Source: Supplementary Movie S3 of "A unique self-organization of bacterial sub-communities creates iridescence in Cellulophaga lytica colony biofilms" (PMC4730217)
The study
The authors study iridescence (colour that depends on the angle of light and view) in colonies of the marine gliding bacterium C. lytica, and look for its physical cause using optical microscopy, spectrophotometry, electron microscopy, image analysis and optical modelling.

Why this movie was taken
It is one of a set showing colonies on different agar media. Here wild isolate CECT 8139 was streaked on low nutrient (LN) agar (agar in artificial seawater) and incubated 24 h at 25°C. A Keyence digital microscope filmed it at x200 under epi-illumination while the plate was continuously rotated; for such views the camera was generally tilted 60° from the plate to avoid specular reflections. Single colour panel with black bars above and below. No dye or fluorescent marker is mentioned; colours are reflected light. No clock or scale bar is visible in the frames seen, and rotation speed and frame interval are not stated. Many frames are duplicates.

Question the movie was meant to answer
How does the colony look in reflected light on this medium, and what happens to its appearance as the plate turns?

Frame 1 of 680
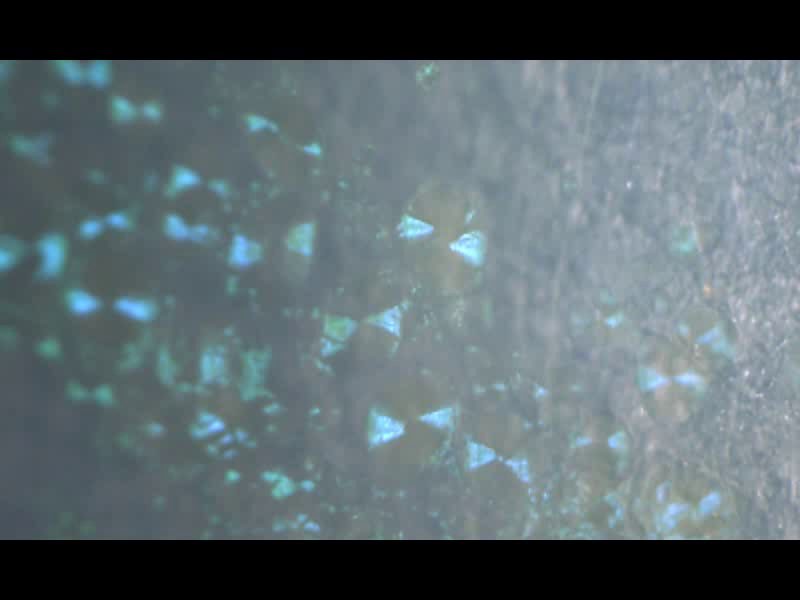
This is a living biofilm of *Cellulophaga lytica*, a rod-shaped marine bacterium that glides over surfaces without flagella. No dye is present, so the bright patches are light that the colony itself sends to the camera. In iridescent colonies of this and related gliding flavobacteria, electron microscopy and optical work point to rods packed side by side in regular, often hexagonal arrays. Their submicrometre spacing diffracts visible light, so colour reports cell spacing, alignment and viewing angle rather than pigment. Individual cells are not resolved here.

After a day on nutrient-poor agar, the population has organised only in patches. Bright short-wavelength reflection comes from scattered domains separated by dull biofilm, and it thins out toward the grainy, pale area on one side, probably sparsely covered agar. Many domains show two opposed wedges meeting near a centre, some within a faint, rounded, dull body. The likeliest reading is that rods curve around, or radiate from, that centre, so only two opposite sectors have the orientation that sends light to the lens. The dull sectors may be equally ordered but wrongly oriented.

Rotating the plate tests this: with circular order, the wedges should keep their direction relative to the camera while different cells light up; with fixed bright patches, they should turn with the colony.

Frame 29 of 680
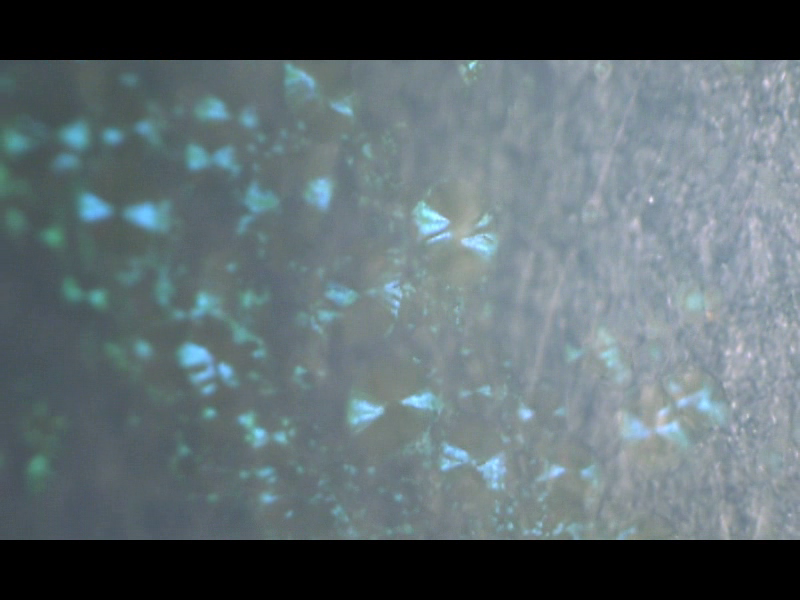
The colony is turned clockwise by about 12° as seen here, and the rounded domains pass the test set out earlier. They ride around as one rigid sheet, yet their paired wedges keep almost the same direction relative to the camera. Different sectors of the biofilm must therefore be sending the light now, so these domains are ordered around a centre, with sectors that were dull simply facing the wrong way. The pattern has two opposed wedges, which suits rods that look the same from either end; a simple dome-shaped surface would explain it less well. Whether cells lie along circles or radii remains open.

The order is imperfect: the large upper domain gains a dark streak across its wedges, probably a seam between differently aligned packets. Irregular patches elsewhere brighten or fade instead, as expected if each holds a fixed local alignment. Nothing here requires cells to glide or rearrange; the changing viewing geometry is sufficient.

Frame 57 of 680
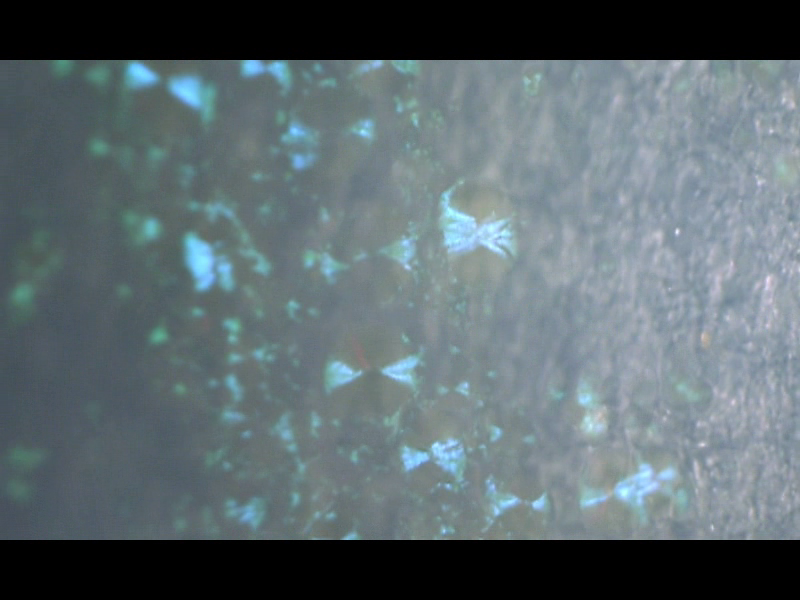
The biofilm turns about another 17° clockwise with its domains holding the same relative positions, so the changes again fit fixed cell packing seen from a new direction. The cleanest rounded domain, below centre, keeps its paired wedges nearly level, extending the evidence for order around a centre.

The less regular domains show how patchy that order is. In the upper domain the dark streak noted earlier closes, leaving finely feathered wedges, and the barred patch on its left gradually fills in. Those dark bands were therefore probably packets of rods aligned or tilted slightly differently, not strips lacking cells. A small domain nearby that showed mainly one wedge gains a second lobe below it, so its order is not simply circular.

A thin, faint long-wavelength streak appears in the clean domain's dull sector. Some cells there evidently reflect light too, perhaps through a different tilt or spacing; this view cannot tell which.

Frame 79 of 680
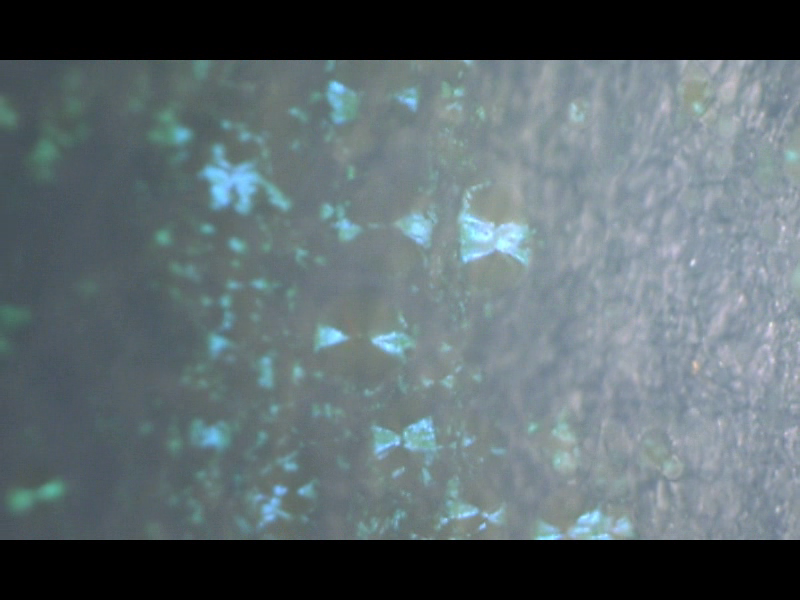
The biofilm turns about another 16° clockwise as an intact sheet, so each rounded domain presents a new sector of already packed cells. The clean domain's wedges stay near level although nearly 50° has now passed, strong support for order around its centre. They pull back from that centre, leaving a wider dull gap, so cells there are probably less regularly packed or differently tilted. Its long-wavelength streak fades within about 10°, as expected from a narrowly aligned packet.

The large upper domain loses its feathering and becomes a fuller bow-tie, so its packets now match the viewing direction more evenly. The irregular patch to its left spreads gradually from a slab into several lobes around a waist, suggesting partly centred order broken by misaligned packets.

On the pale side, a patch that reflected light dims to dull rounded bodies that remain visible. That area therefore probably holds small cell clusters and is not simply sparse agar; their loss of colour reflects orientation, not dispersal.

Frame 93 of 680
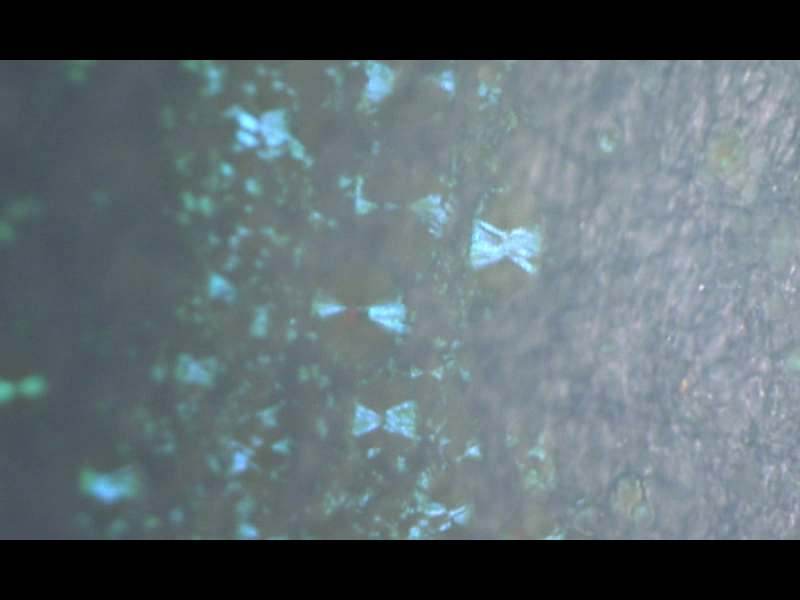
The biofilm turns about another 12° clockwise as an intact sheet, and the clean domain keeps its wedges level after roughly 60°. Its opposite sectors are not equivalent, however: one wedge narrows to a sliver while its partner becomes fuller and blunter, so rods are probably aligned or tilted differently on the two sides of the centre.

In the dull gap between those wedges, a small long-wavelength spot gradually strengthens. At least some cells there are therefore ordered, so my earlier suggestion that the gap is less regularly packed needs softening. A different tilt or wider spacing could shift their reflected colour, and this view cannot separate the two.

The irregular patch gathers its lobes into two broad wings split by dark slits, strengthening the case for partly centred order interrupted by misaligned packets. The large upper domain regains dark stripes, again revealing seams between packets. These changes track the turning sheet and need no cell movement.

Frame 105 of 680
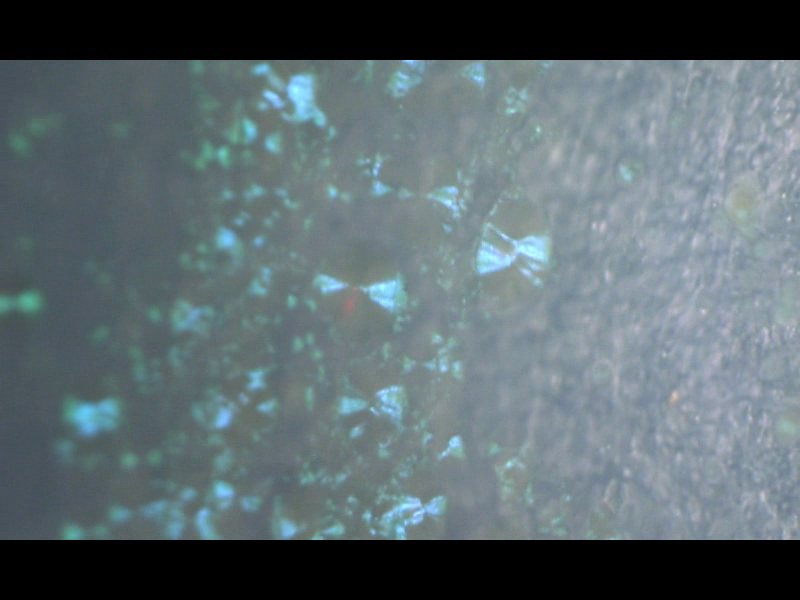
The biofilm turns about another 10° clockwise as an intact sheet, and order around each centre holds while local packing decides how well each sector reflects. The large upper domain shows this most plainly: its lean flips by nearly 20° against the turn as stripes on one edge of each wedge detach and dim. Its outer packets are evidently leaving the reflecting direction one after another.

The clean domain stays lopsided. Both wedges extend back toward the centre, but the thinned one still lights only about half the area of its partner, so those two sectors do differ in packing or alignment.

Its long-wavelength spot lengthens into a radial streak in one dull sector only, then begins to weaken, pointing to a narrow packet that meets a different diffraction condition, probably through tilt or spacing.

Near the dark edge, a domain lit mainly on one side gradually gains two wings around a waist, so centred order extends there too. The domain below the clean one instead loses symmetry as one wing shrinks and the other develops a dark slit. The irregular patch's left wing breaks into streaks while its right fills, so its order is more fragmented than I suggested.

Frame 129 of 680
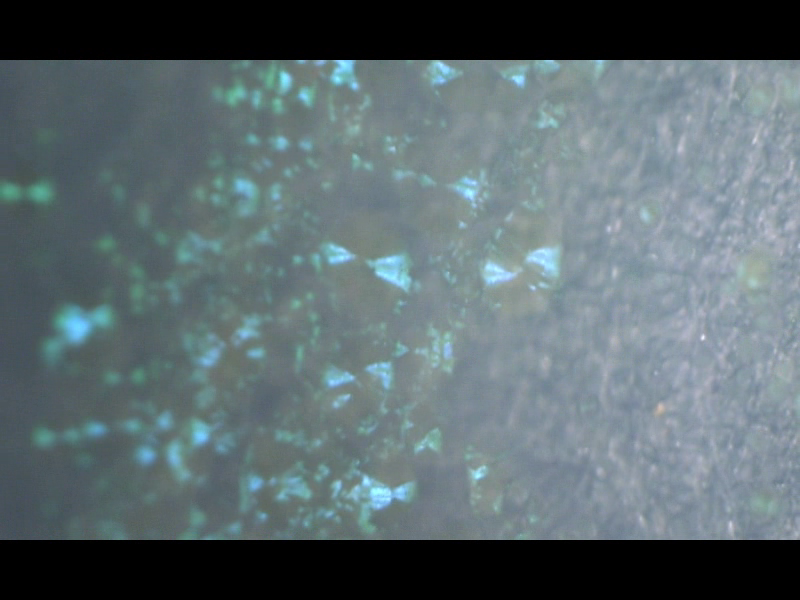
The biofilm turns about another 15° clockwise as an intact sheet, and the differences between neighbouring domains now show how imperfect their centred order is. The clean domain's paired wedges tilt partway with the turning colony, whereas the large upper domain's lean the opposite way as its upper-left and lower-right stripes fade. The two sit close together under nearly the same lighting, so the opposite leans probably come from local cell alignment or tilt that departs from perfect circles or radii. "Level" wedges, as I described them earlier, are therefore only approximate.

The clean domain's long-wavelength streak fades away within this turn, again fitting a narrowly aligned packet. Below it, the neighbouring domain recovers more even wings, yet a small separate patch stays lit while riding around with the sheet, as if its cells tolerate a wider range of viewing directions.

The domain near the dark edge loses its two-winged shape and becomes lopsided, so its order is only partly centred.

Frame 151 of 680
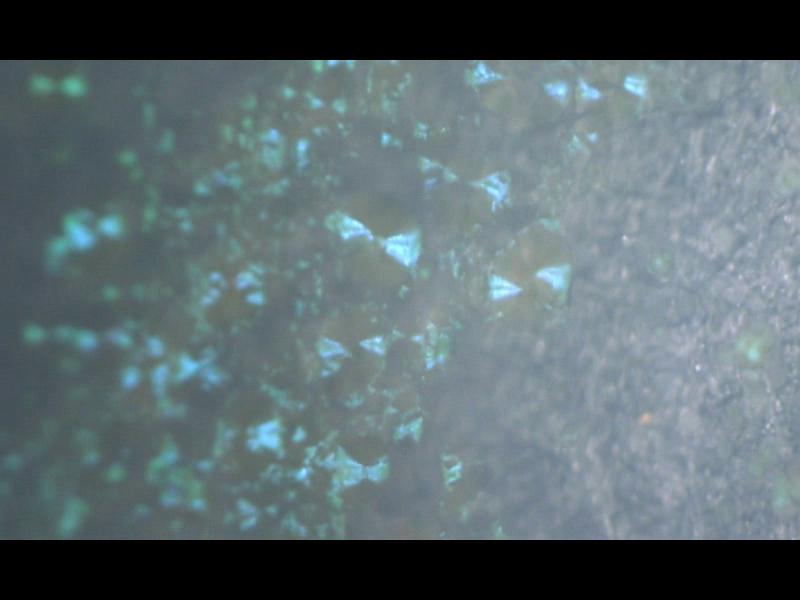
The biofilm turns about another 12° clockwise as an intact sheet, and the light passes unevenly from sector to sector within each domain. The clean domain's wedges lean further with the turn, by roughly half its angle. In that stretch, rod alignment probably changes more sharply around the centre than in a perfect circle, or these packets reflect over a wider range of directions. The large upper domain keeps its opposite lean while its wedges draw apart from the centre, so neighbouring domains still differ in local order.

Between the two main domains, an irregular domain lit mainly on one side gains a streaky second wing around a waist, suggesting partly centred order there. Below the clean domain, one wing of the neighbouring domain shrinks, while the small separate patch rides around with the sheet and joins the other wing. That patch evidently keeps reflecting while the turn carries it into the sector that is usually lit.

Farther into the biofilm, a feathery patch fills into a compact bright cluster early in this turn. Its packets evidently share an alignment and reach the reflecting direction nearly together; cell regrouping is not needed to explain it.

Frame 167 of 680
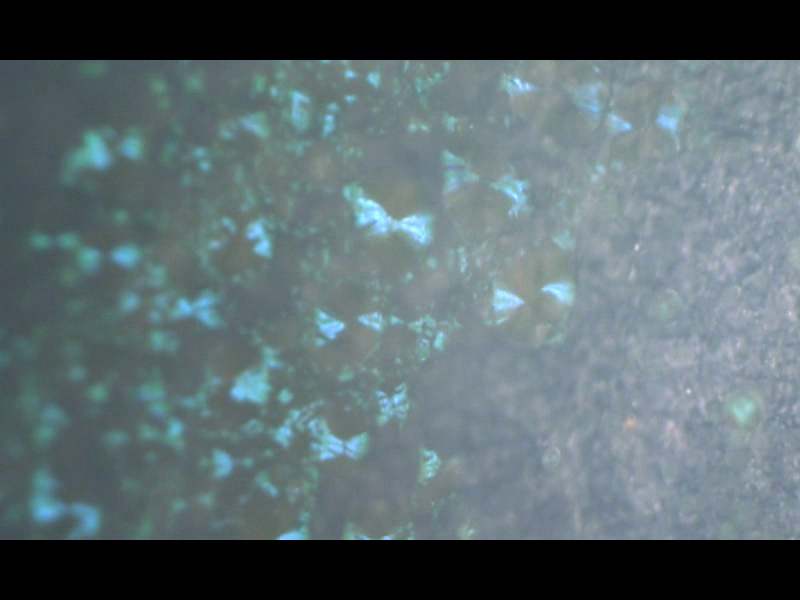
The biofilm turns about another 10° clockwise as an intact sheet, and the clean domain behaves more like a centred array again. Its wedges do not follow this turn; they keep a similar lean and draw together at the centre, with more ragged edges. The half-speed drift noted earlier was therefore probably a local stretch of irregular packing, not a property of the whole domain. The large upper domain holds its opposite lean and its dull gap.

Elsewhere, reflection passes between packets. The irregular domain between the two main ones fills its left wing as its right thins to an arc. Farther into the biofilm, an X-shaped bow-tie stays bright while packets beside it gradually dim, and a nearby domain fuses two spots into one wing as its opposite side weakens. Packets within a domain evidently differ in alignment or tilt.

On the pale side, a rounded patch becomes more distinct, again suggesting ordered cell clusters there.

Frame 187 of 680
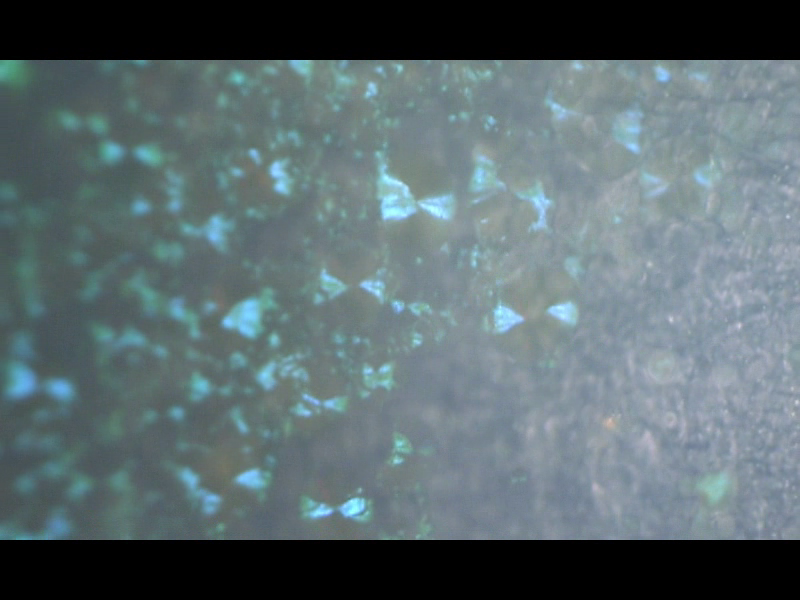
The biofilm turns about another 14° clockwise as an intact sheet, and the clean domain gives some of its best evidence for centred order. Its wedges swing back toward level, against the turn, while the left one fills into a broad triangle and the two still meet. The reflecting condition must therefore be passing to differently placed cells. The large upper domain's opposite lean also eases, so both leans probably came from local irregularities in packing.

Less regular domains change hands unevenly. Below the clean domain, the neighbouring domain's wings become nearly equal. Deeper in the biofilm, the X-shaped bow-tie loses most of one side, while a hooked domain gradually loses its curl and becomes a compact two-lobed form. That curl was probably a packet curving away from the surrounding alignment.

A bow-tie close by shrinks to thin strips, and a domain at the pale margin dims; misorientation explains both without dispersal or gliding.

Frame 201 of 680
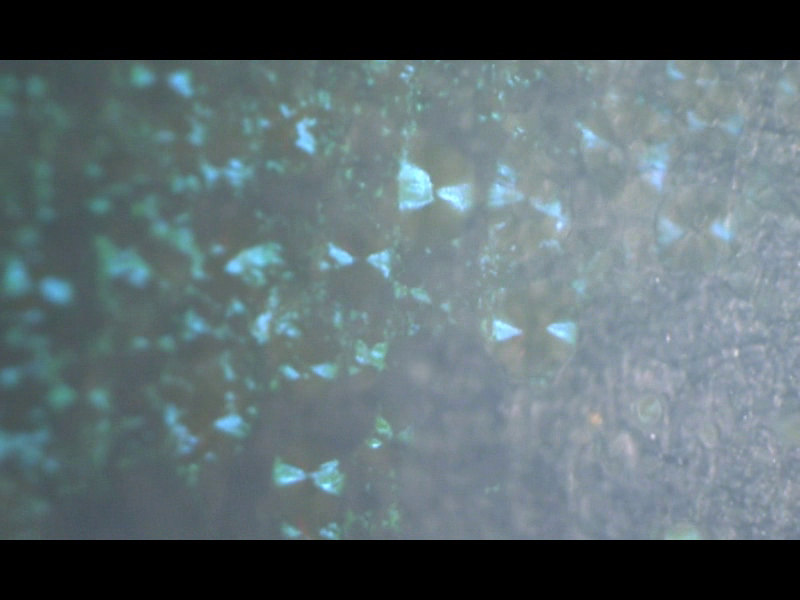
The biofilm turns about another 12° clockwise as an intact sheet, and the large upper domain now matches a centred array most closely. Its wedges settle level, ending the opposite lean noted earlier, so that lean came from local packing rather than from the whole domain. Its centre stays dull inside a visible rounded body, so cells around the middle probably have a different tilt or looser order.

The clean domain is less symmetrical: its broad wedge loses its outer spike and becomes a blunt, rounded block beside a smaller, slimmer partner. The spike was probably a narrowly aligned packet that has passed out of the reflecting direction.

Deeper in the biofilm, a faint arch gradually fills into a compact bright patch, while one lobe of a nearby bow-tie weakens and its partner stays bright. The domain at the pale margin regains a clearer pair of wedges after dimming earlier, supporting misorientation over dispersal.

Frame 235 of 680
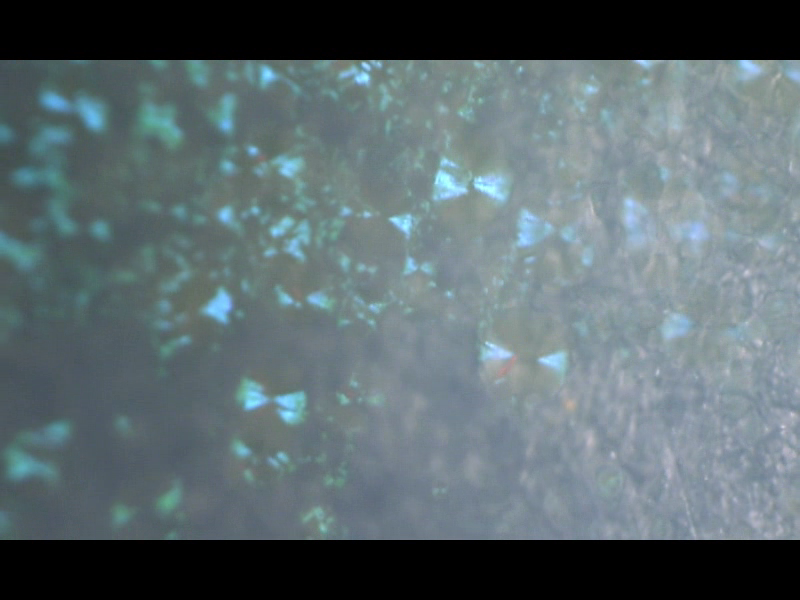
The biofilm turns about another 18° clockwise as an intact sheet, and domains again differ in how evenly light passes from sector to sector. The clean domain's blunt block gradually narrows while its slim partner broadens, leaving a nearly level, more balanced bow-tie. A broad sector of similarly aligned cells is therefore leaving the reflecting direction. If rods reflect alike from either end, the same cells should light again on the opposite side after half a turn. Deep in the biofilm, a blurred two-lobed domain keeps almost the same lean despite the turn, extending evidence for centred order there.

The large upper domain gradually gains a long-wavelength streak beside its left wedge. The narrow packets first noted in the clean domain are therefore not peculiar to it, though tilt and spacing remain equally possible causes.

On the pale side, a paired domain's brighter wedge fades as its opposite becomes dominant, so these sectors are not perfectly matched. Elsewhere, a compact bright cluster shrinks and a two-winged domain becomes mostly one-sided, consistent with misaligned packets leaving the reflecting direction without cell rearrangement.

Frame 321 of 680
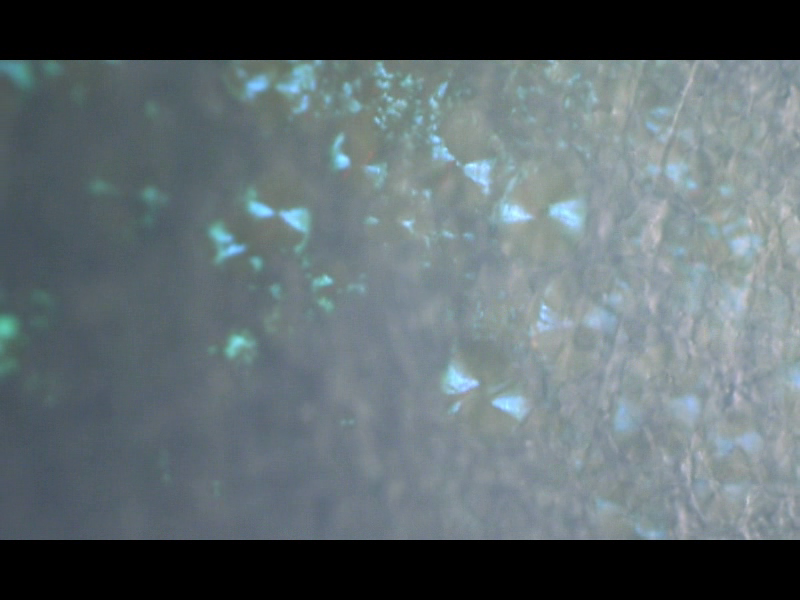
The biofilm turns about another 40° clockwise as an intact sheet, and the clean domain keeps its wedges level throughout. A new set of sectors must therefore meet the reflecting condition. The gap at its centre widens steadily, probably as cells with a different tilt or looser order near the middle come round, and a faint long-wavelength streak comes and goes in a dull sector. The deep two-lobed domain also holds its slight lean, and a thin arm extends from its right lobe along the rim, so cells there evidently share a reflecting orientation.

The large upper domain loses its long-wavelength streak early, then leans with the turn by roughly a third of its angle. The clean domain drifted in a similar way earlier, so such drift probably reflects irregular stretches of alignment common to these domains. A smaller domain gains its own long-wavelength spot as one wing curls upward.

Beside the clean domain, a one-sided neighbour frays, then refills as two wings: its dull side had kept its order. The dark side loses most of its bright patches because the turn brings the domain-poor sector there. The dimness itself is lighting that stays with the view, so this is neither dispersal nor loss of order.

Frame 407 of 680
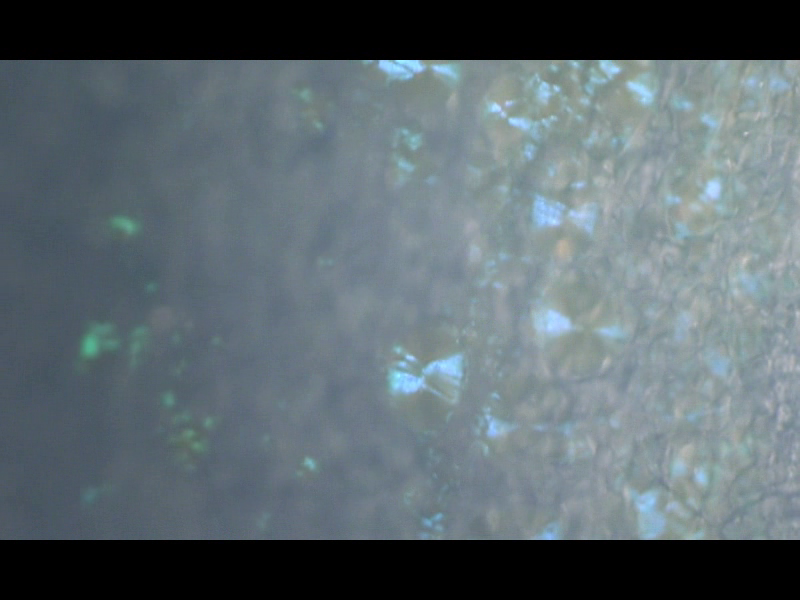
The biofilm turns nearly 60° more clockwise as an intact sheet, and the large upper domain, now lowest of the three clear ones, repeats a sequence it showed half a turn earlier. Its wedges fray into fans as new strips light, merge into a full bow-tie, then separate with the opposite lean, as they did between frames 29 and 105, with the sides exchanged. The same cells therefore reflect again once reversed, as expected from rods that lie flat and look alike from either end; strongly sloping packets should light only once per turn. The neighbour beside the clean domain also loses its steep lean and becomes two level, blunt wings.

The clean domain's long-wavelength streak crosses its dull gap, peaks about halfway through and fades. Its wedges end slightly tilted and unequal, again showing imperfectly matched sectors.

Domains carried out of the dark side shift toward shorter wavelengths, while packets newly brought into that side reflect longer ones. Because the gradient stays put as the cells change, it probably comes mostly from local lighting and viewing angle rather than different cell spacing.

